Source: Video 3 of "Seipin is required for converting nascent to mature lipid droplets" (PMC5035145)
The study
The authors use Drosophila and human cells to ask what seipin, a protein of the endoplasmic reticulum (ER), does in the formation of lipid droplets, the organelles that store neutral lipids such as triglycerides. Cells are given oleic acid to induce droplet formation.

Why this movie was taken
It follows droplet formation in 3-D over time in living Drosophila S2 cells. Left panel: control cell. Right panel: cell with seipin knocked down by RNAi. Both express cherry-LiveDrop, a membrane hairpin from the enzyme GPAT4 fused to mCherry, used as a probe for ER membrane and forming lipid droplets. Lattice light-sheet microscopy, deconvolved; each panel is a 3-D projection of about one third of the cell's thickness. Colours run from dark red to white, presumably with rising signal. Imaging began about 2-10 min after 1 mM oleic acid. The printed clock (min:sec) runs 00:00 to 16:40, about 5 s per frame (the methods give about 4 s per volume). No readable scale bar; the small bar at left appears to be a progress bar.

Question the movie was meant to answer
How does the LiveDrop signal change over time after oleic acid, and does it differ between control and seipin-knockdown cells?

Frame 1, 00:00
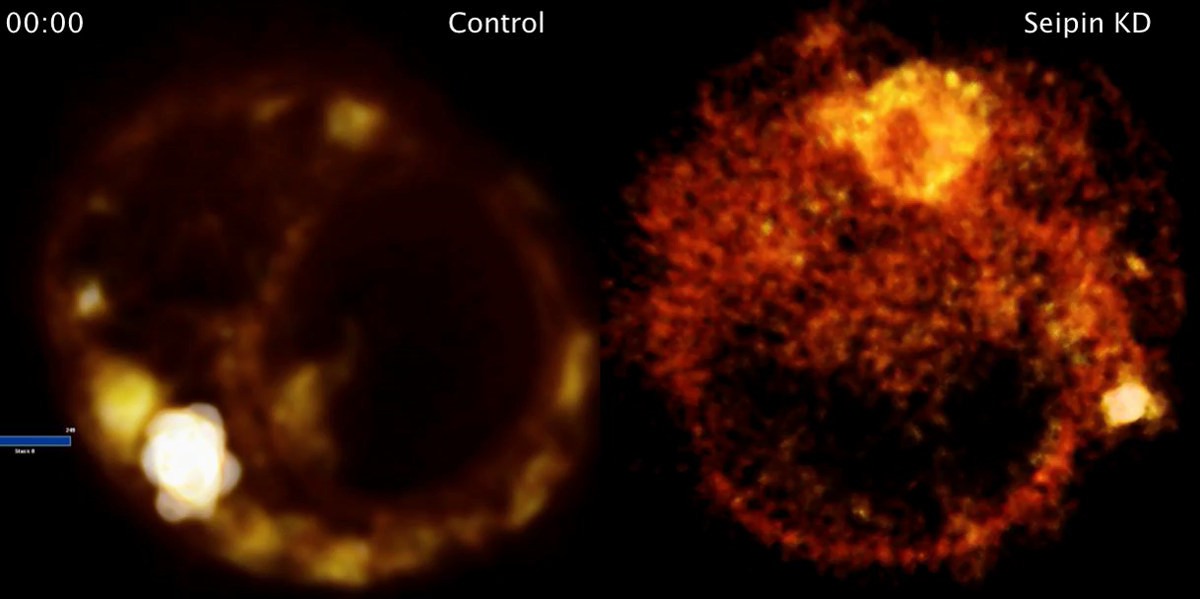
LiveDrop is a membrane hairpin that sits in the ER bilayer and can slide onto a droplet's phospholipid monolayer, so it reports both the ER and the droplets emerging from it. These S2 cells have just been given oleic acid. From other work, ER enzymes esterify it into triglyceride, which collects between the bilayer leaflets as a lens and buds toward the cytosol. The nascent droplet then grows while staying connected to the ER, and seipin sits at those junctions. Comparing control with knockdown asks whether droplets start, accumulate LiveDrop and grow normally without it.

At clock 00:00, some minutes into the oleate load, LiveDrop in the control cell lies mainly in ER, outlining a large dark space, probably the nucleus, and thickening into peripheral patches. One very bright lobed body could be clustered pre-existing droplets or accumulated membrane and probe. The knockdown cell shows a dense, mottled ER around a dark region that is probably its nucleus. It also has a large LiveDrop-rich body with a dimmer centre, perhaps packed or whorled ER, and a compact bright spot at the edge. Faint specks are scattered through its ER, but one frame cannot separate nascent droplets from ER texture. Because display scaling may differ between panels, brightness should be compared within each cell.

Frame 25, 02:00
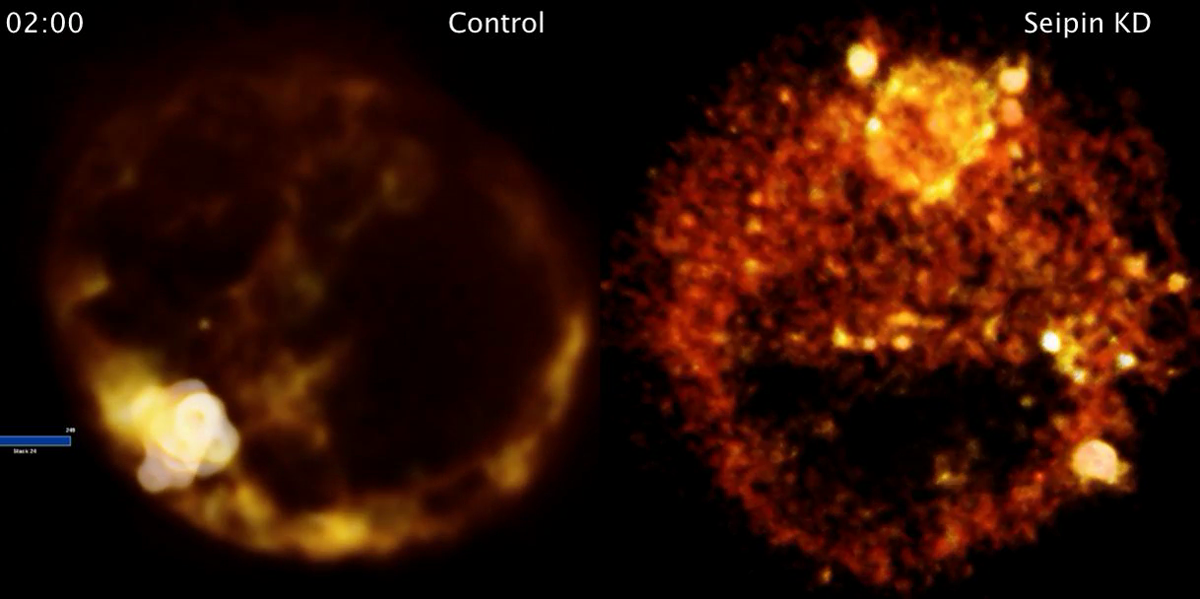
The seipin-depleted cell is concentrating LiveDrop into discrete puncta, as expected if triglyceride is forming many small lenses or nascent droplets. A faintly mottled patch of ER beside the presumed nucleus sharpens into a ring by 01:00, and its outline gives way to a few intense spots by 02:00. From about 01:00, other puncta appear along the nuclear border, and one on the flank of the large LiveDrop-rich structure stays bright to the end of the interval. So droplet initiation probably does not need normal seipin levels, though puncta could also be probe-rich ER. Larger rounded bodies outside that structure arrive at full size within about ten seconds, and the compact edge spot fades and returns. These are too abrupt for growth, so they are probably pre-existing droplets crossing the edge of the imaged slab.

The control cell gains few clear puncta. Its bright cluster loosens and shows a ring-like outline, favouring droplets with LiveDrop on their surface over a membrane aggregate. Its ER shifts shape while keeping its peripheral patches. Fewer puncta could mean that lipid is feeding existing droplets, but their growth is not evident yet.

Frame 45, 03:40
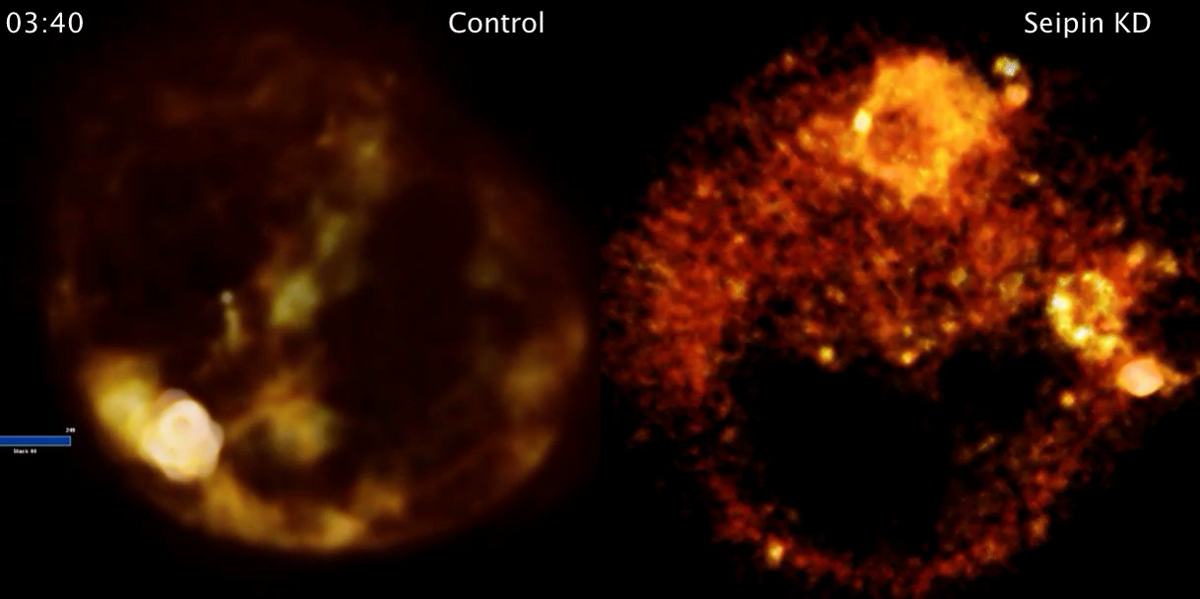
The seipin-depleted cell keeps making small LiveDrop-rich foci, and clear foci reach their greatest number here, about half again as many as in the first minute and a half, but most do not last. The row of puncta along the presumed nuclear border thins and shifts instead of building into larger bodies. That fits small lenses that move or fail to grow, though spots leaving the imaged slab would look the same. One exception is the bright focus on the flank of the large LiveDrop-rich structure, which persists throughout and may be a stable nascent droplet. The ring beside the nucleus re-forms within half a minute as a beaded circle, dims, and is intense again by 03:40. It is probably one structure, either clustered tiny droplets or ER wrapped around another organelle. The bright edge body travels along the cell periphery toward it without clear growth.

In the control cell, the cluster's outer lobes fade until one rounded body dominates, from rearrangement, fusion or movement out of the slab. One small punctum strengthens beside the central ER strand and persists, making it the best candidate here for a nascent droplet. The strand itself gains LiveDrop while some peripheral patches weaken, consistent with ER remodelling.

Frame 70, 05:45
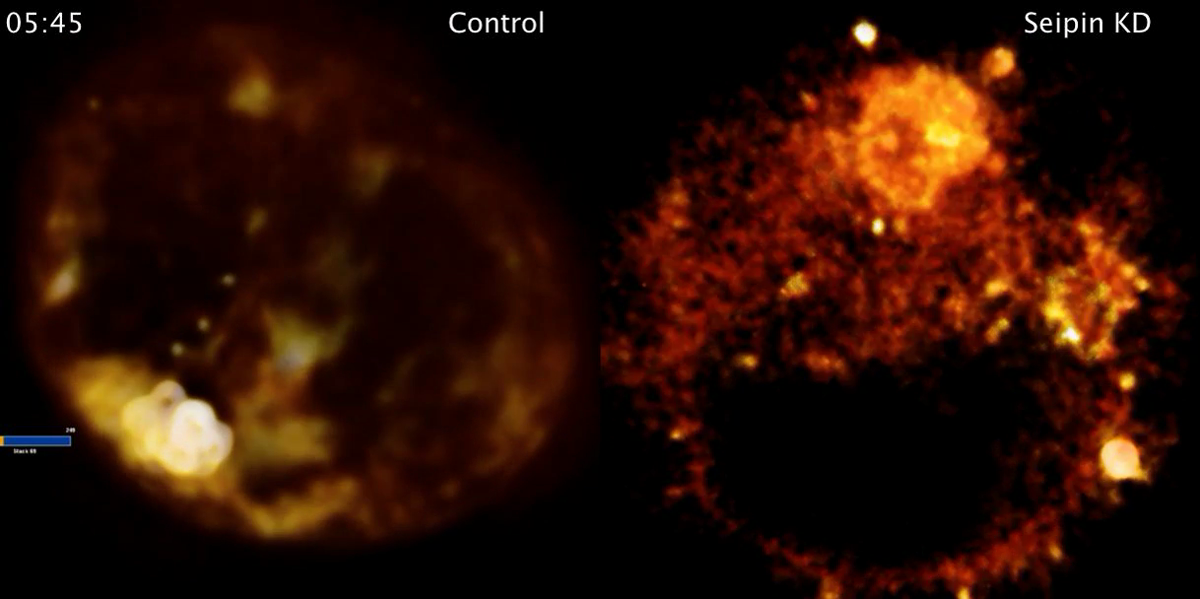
The control cell now has a small set of separate LiveDrop puncta, which strengthens the case for new droplets forming. The single punctum beside the central ER strand is joined by a second by 04:20, and three lie in a loose row by 05:45. All stay small, so initiation is clearer than growth, and drift into the slab could add some. The bright cluster again shows several rounded lobes, so its earlier reduction to one body was probably rearrangement or movement out of the slab, not fusion. The ER strand straightens by 04:00, then fades and fragments after 05:00 as patches at the cell edge strengthen, fitting continued ER remodelling.

In the seipin-depleted cell, most foci still turn over without enlarging. Spots over the presumed nucleus last well under a minute, and the focus on the flank of the large LiveDrop-rich structure is lost by about 04:40. Two others persist from about 04:20: one in the mid-cell ER, which flickers and is dim at 05:45, and one on the nuclear border, which stays compact. The ring fills in, then reopens as a beaded circle, while the edge body reverses and moves away at similar size, so the two did not merge.

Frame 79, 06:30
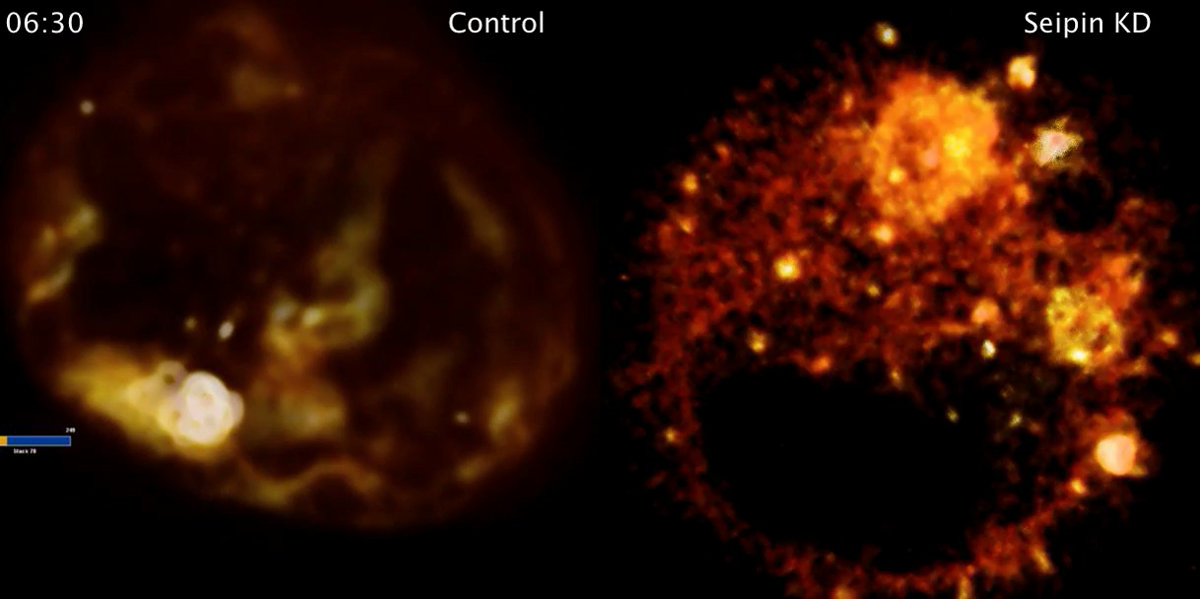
The seipin-depleted cell still concentrates LiveDrop into many small foci, and a few now last. The mid-cell focus present since about 04:20 regains its brightness by 06:10 and stays to 06:30, so it has lasted over two minutes and is probably a nascent droplet retaining probe. The focus on the nuclear border also persists. Specks over the presumed nucleus still come and go within seconds. The beaded ring becomes more compact but keeps separate foci, favouring clustered small bodies over one enlarging droplet. An irregular bright body appears beside the large LiveDrop-rich structure between 06:20 and 06:30, too abruptly for droplet growth; it probably moved into the slab. The edge body does not clearly enlarge.

In the control cell, the ER strand re-forms as a curved, branching sheet or tubule with bright beads by 06:15, so its earlier fragmentation was reversible. The nearby puncta rearrange, leaving two obvious ones, while a peripheral punctum brightens and persists. The bright cluster keeps its ring-like outlines, without measurable growth.

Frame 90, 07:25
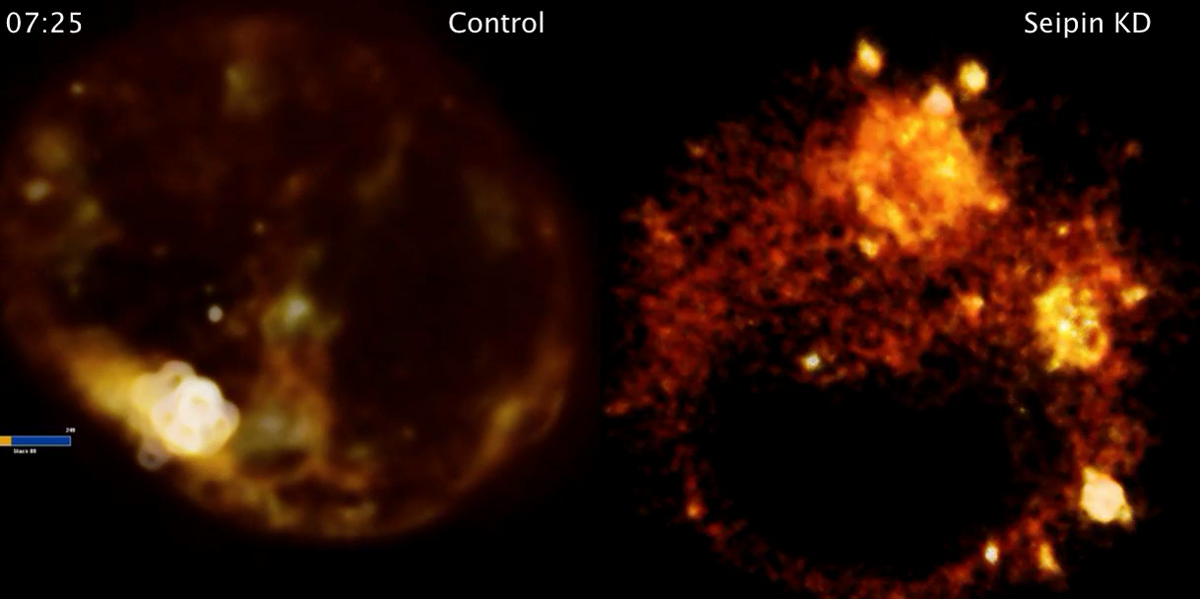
The seipin-depleted cell still forms small LiveDrop-rich foci but retains few of them. The compact mid-cell focus dims by 06:40 and is gone by 06:50, after about two and a half minutes; its lens may have dispersed, or it left the slab. The punctum on the presumed nuclear border lasts the whole interval, flickering and shifting along the border without enlarging. The irregular body beside the large LiveDrop-rich structure flickers, turns round and bright at 06:50, then vanishes by 07:15, which supports a body crossing the slab edge rather than growth. The beaded ring fills in and becomes more compact, still with separate foci.

In the control cell, one compact punctum beside the ER strand stays clear while its neighbours fade, probably a stable nascent droplet. The strand thins, then mostly fades, leaving a LiveDrop-rich focus at its base. The bright cluster keeps its rounded lobes; a small ring-like body beside it at 07:25 is probably a droplet entering view.

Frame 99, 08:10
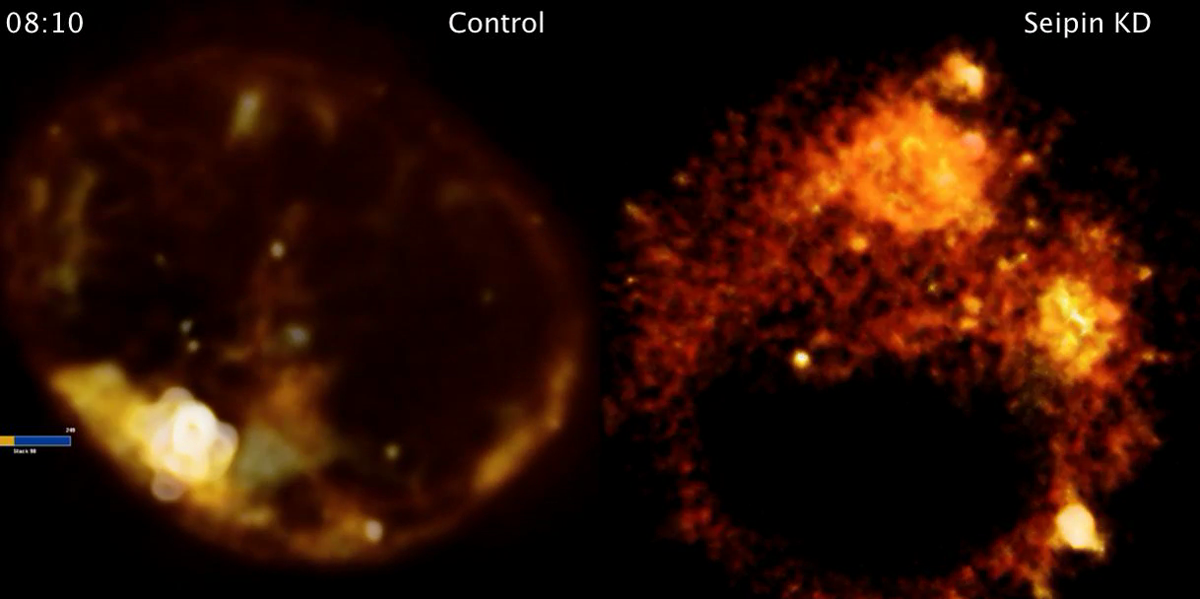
The control cell now holds several separate LiveDrop puncta that persist, as expected if new droplets form at different ER sites and keep their probe. One near the cell edge and another beside the basal ER appear by 07:40 and are still there at 08:10; one along the central ER strand is distinct from 07:55. All stay small, and some may have drifted into the slab. The ring-like body beside the bright cluster stays attached and shifts with it, so it is probably a neighbouring droplet in the cluster. The adjacent ER gains LiveDrop, perhaps as sheets gather there.

In the seipin-depleted cell, two bodies outside the large LiveDrop-rich structure approach, touch by 08:00 and appear as one lobed body at 08:10. Clustering, fusion or one leaving the slab could explain this. The nuclear-border punctum again persists without enlarging, while specks near the nucleus fade within seconds. The bright edge body keeps moving along the periphery without growing.

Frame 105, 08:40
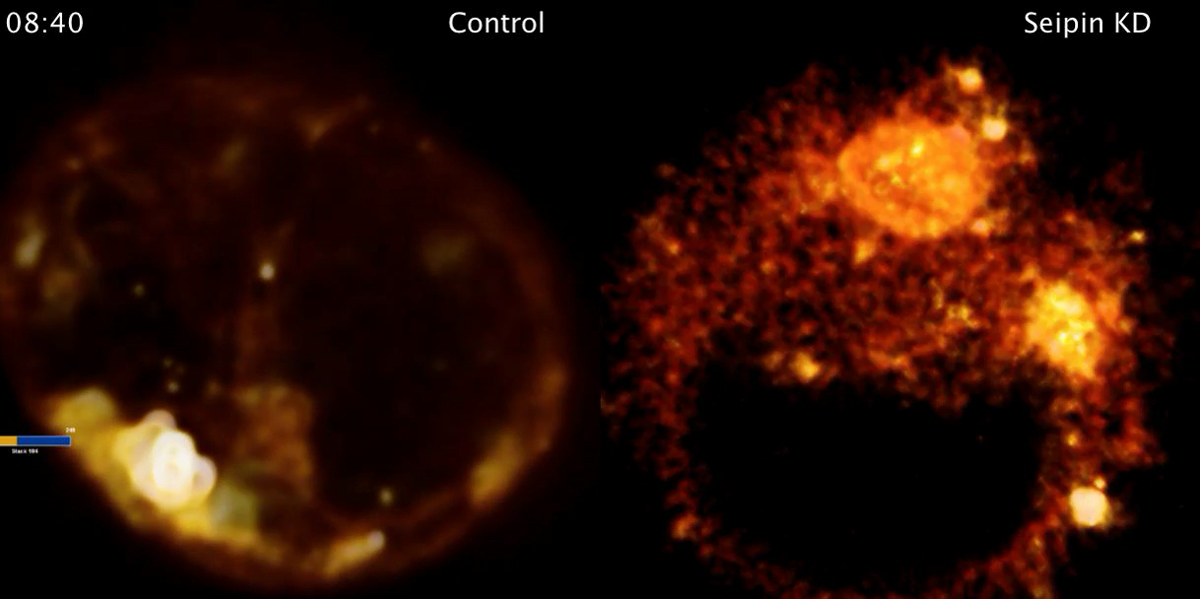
The control cell keeps some LiveDrop puncta while losing others from view. The punctum on the central ER strand shifts along with it and stays compact, as do two near the basal edge, consistent with stable nascent droplets. The pair above the bright cluster persists to 08:30, then fades to faint specks within ten seconds, probably by leaving the slab. The ring-like body under the cluster also fades gradually, while the neighbouring ER gathers into a clearer sheet.

In the seipin-depleted cell, the joined body outside the large LiveDrop-rich structure resolves into two round bodies by 08:25, which move apart by 08:40. They were therefore probably only touching, and fusion, which I had left open, is unlikely. The nuclear-border punctum loses its compact shape within five seconds and remains a diffuse, fluctuating patch, perhaps several tiny foci or probe-rich ER. The large structure gains a sharp oval outline by 08:40, which suggests rearranged membrane or a different section of it in view. The edge body rounds up without clear growth.

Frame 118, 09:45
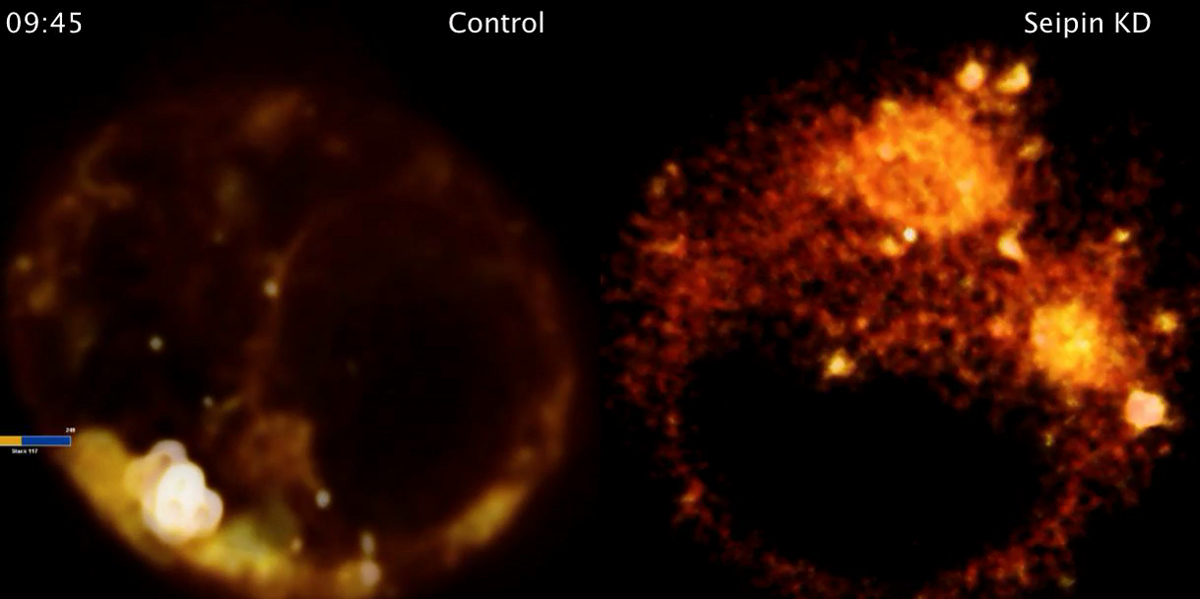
The control cell keeps its small LiveDrop puncta at separate ER sites, which supports stable nascent droplets. The one on the central strand holds its place while the strand lengthens into a curved sheet or tubule along the presumed nucleus. A faint punctum in the nearby cytoplasm becomes clearer and persists. Another beside the basal ER is seen only at 09:45, so it may have just entered the slab. None grows measurably.

In the seipin-depleted cell, the edge body moves along the periphery to the beaded patch by about 09:25, then nearly stops beside it without fusing or clearly enlarging; motor transport or cytoplasmic movement could carry it. The patch becomes more evenly filled as its foci blur together. The nuclear-border focus is compact again by 09:25, so its earlier diffuseness was not lasting loss. A small punctum beside the large structure blinks in and out from about 09:00 and is very bright at 09:35 and 09:45, more likely crossing the slab edge than growing there; a dimmer round body next to it persists throughout. The large structure loses its sharp outline, favouring a changed section or loose membrane arrangement.

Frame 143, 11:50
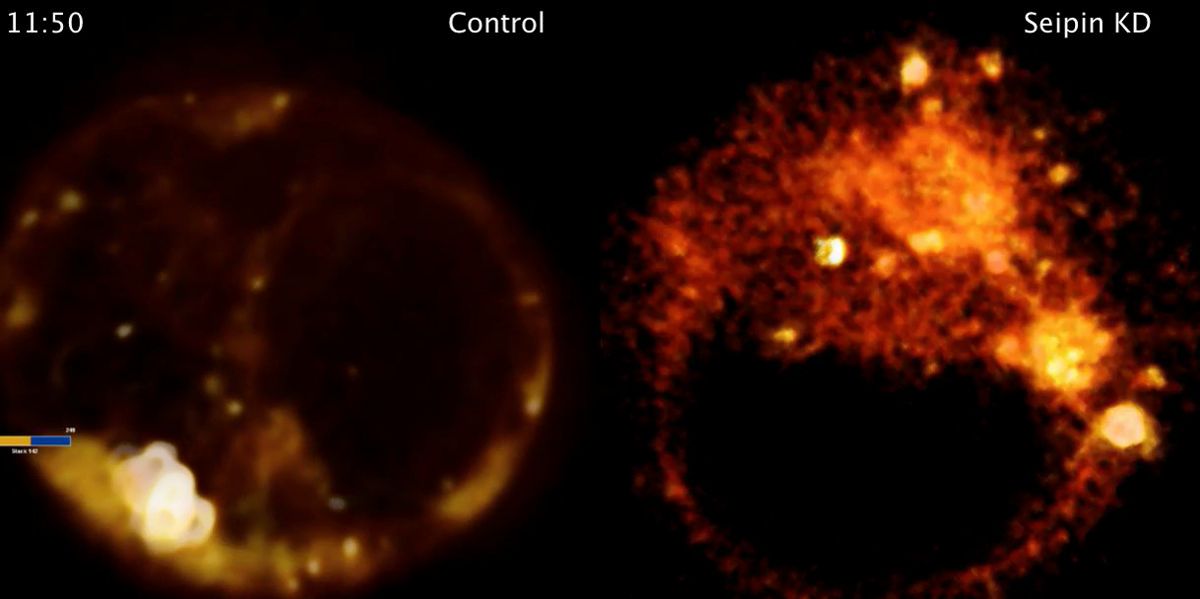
The seipin-depleted cell keeps producing small LiveDrop-rich bodies, and several now last for minutes beside the large structure. The dim round body beneath it persists throughout. The bright punctum next to it gains a neighbour by 10:25. Both are intense and almost touching at 10:50, then form one elongated, dimmer body by 11:10 that flattens against the structure by 11:50. Fusion, stacking or partial exit from the slab could each explain this, and their earlier separable pairs argue for caution. A bright, ring-like body appears in mid-cell ER by 11:30, probably arriving rather than growing. The edge body looks rounder and about half again as large as at 11:00, but this only restores its area at the start of the movie, so a fuller section fits better than growth. The large structure loses its compact border and blends into nearby ER, again suggesting loosely arranged membrane.

The control cell keeps its cytoplasmic and central-strand puncta and shows more at the periphery and along the strand by 11:50, consistent with continued initiation. They stay small, while the bright cluster's ring-like lobes rearrange without clear growth.

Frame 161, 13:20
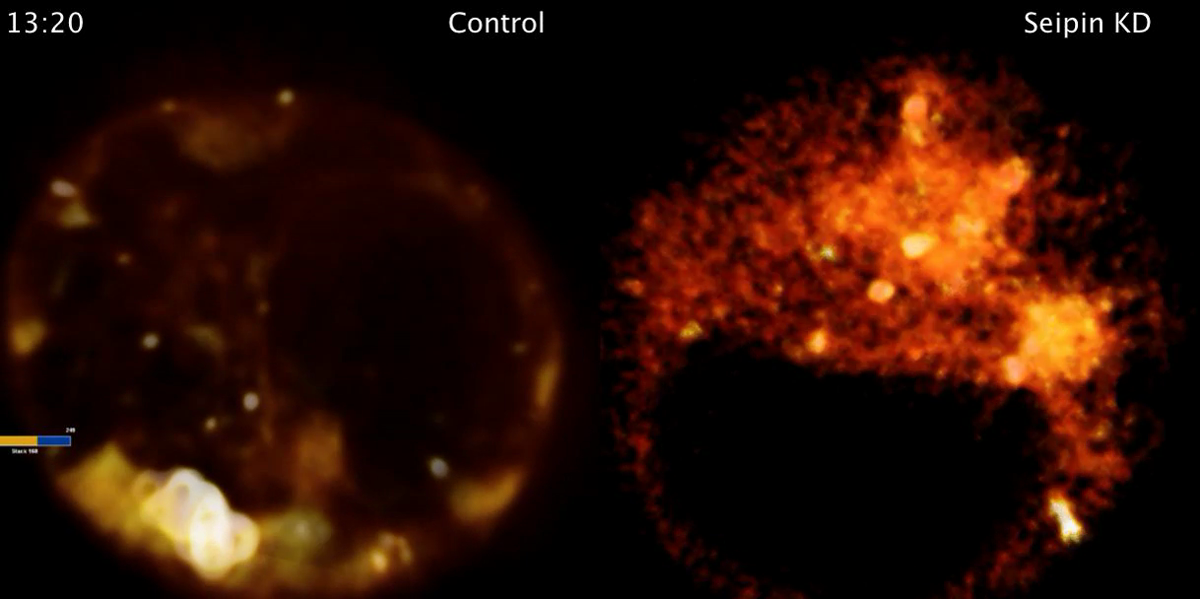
The control cell's droplets stay separate, and some now stand out more strongly, consistent with continued LiveDrop loading. The cytoplasmic punctum persists throughout, and a pair near the cell edge brightens by 12:20 while shifting position. Compact bodies become clear near the basal periphery by 12:50 and beside the central strand by 13:05, though either could have entered the slab. The bright cluster's ring-like lobes spread into a longer chain, so they remain separate droplets rather than fusing.

In the seipin-depleted cell, clear foci are down to about half their early peak although the ER signal has not dimmed, so small foci are being lost, merging, or leaving the slab faster than they form. Small bodies keep moving and gathering around the large structure. Two move inward from the periphery, one reaching its edge by about 12:50. The body beneath the structure, visible since about 07:10, becomes more distinct and round by 13:20, which fits a surviving droplet that is maturing. The flattened body there shows two lobes around 12:35-12:50, favouring stacking over fusion, while the bright mid-cell ring fades soon after 12:00. The edge body shrinks to nothing between 12:20 and 12:50, probably by leaving the slab, and an irregular body lies farther along the periphery at 13:20.

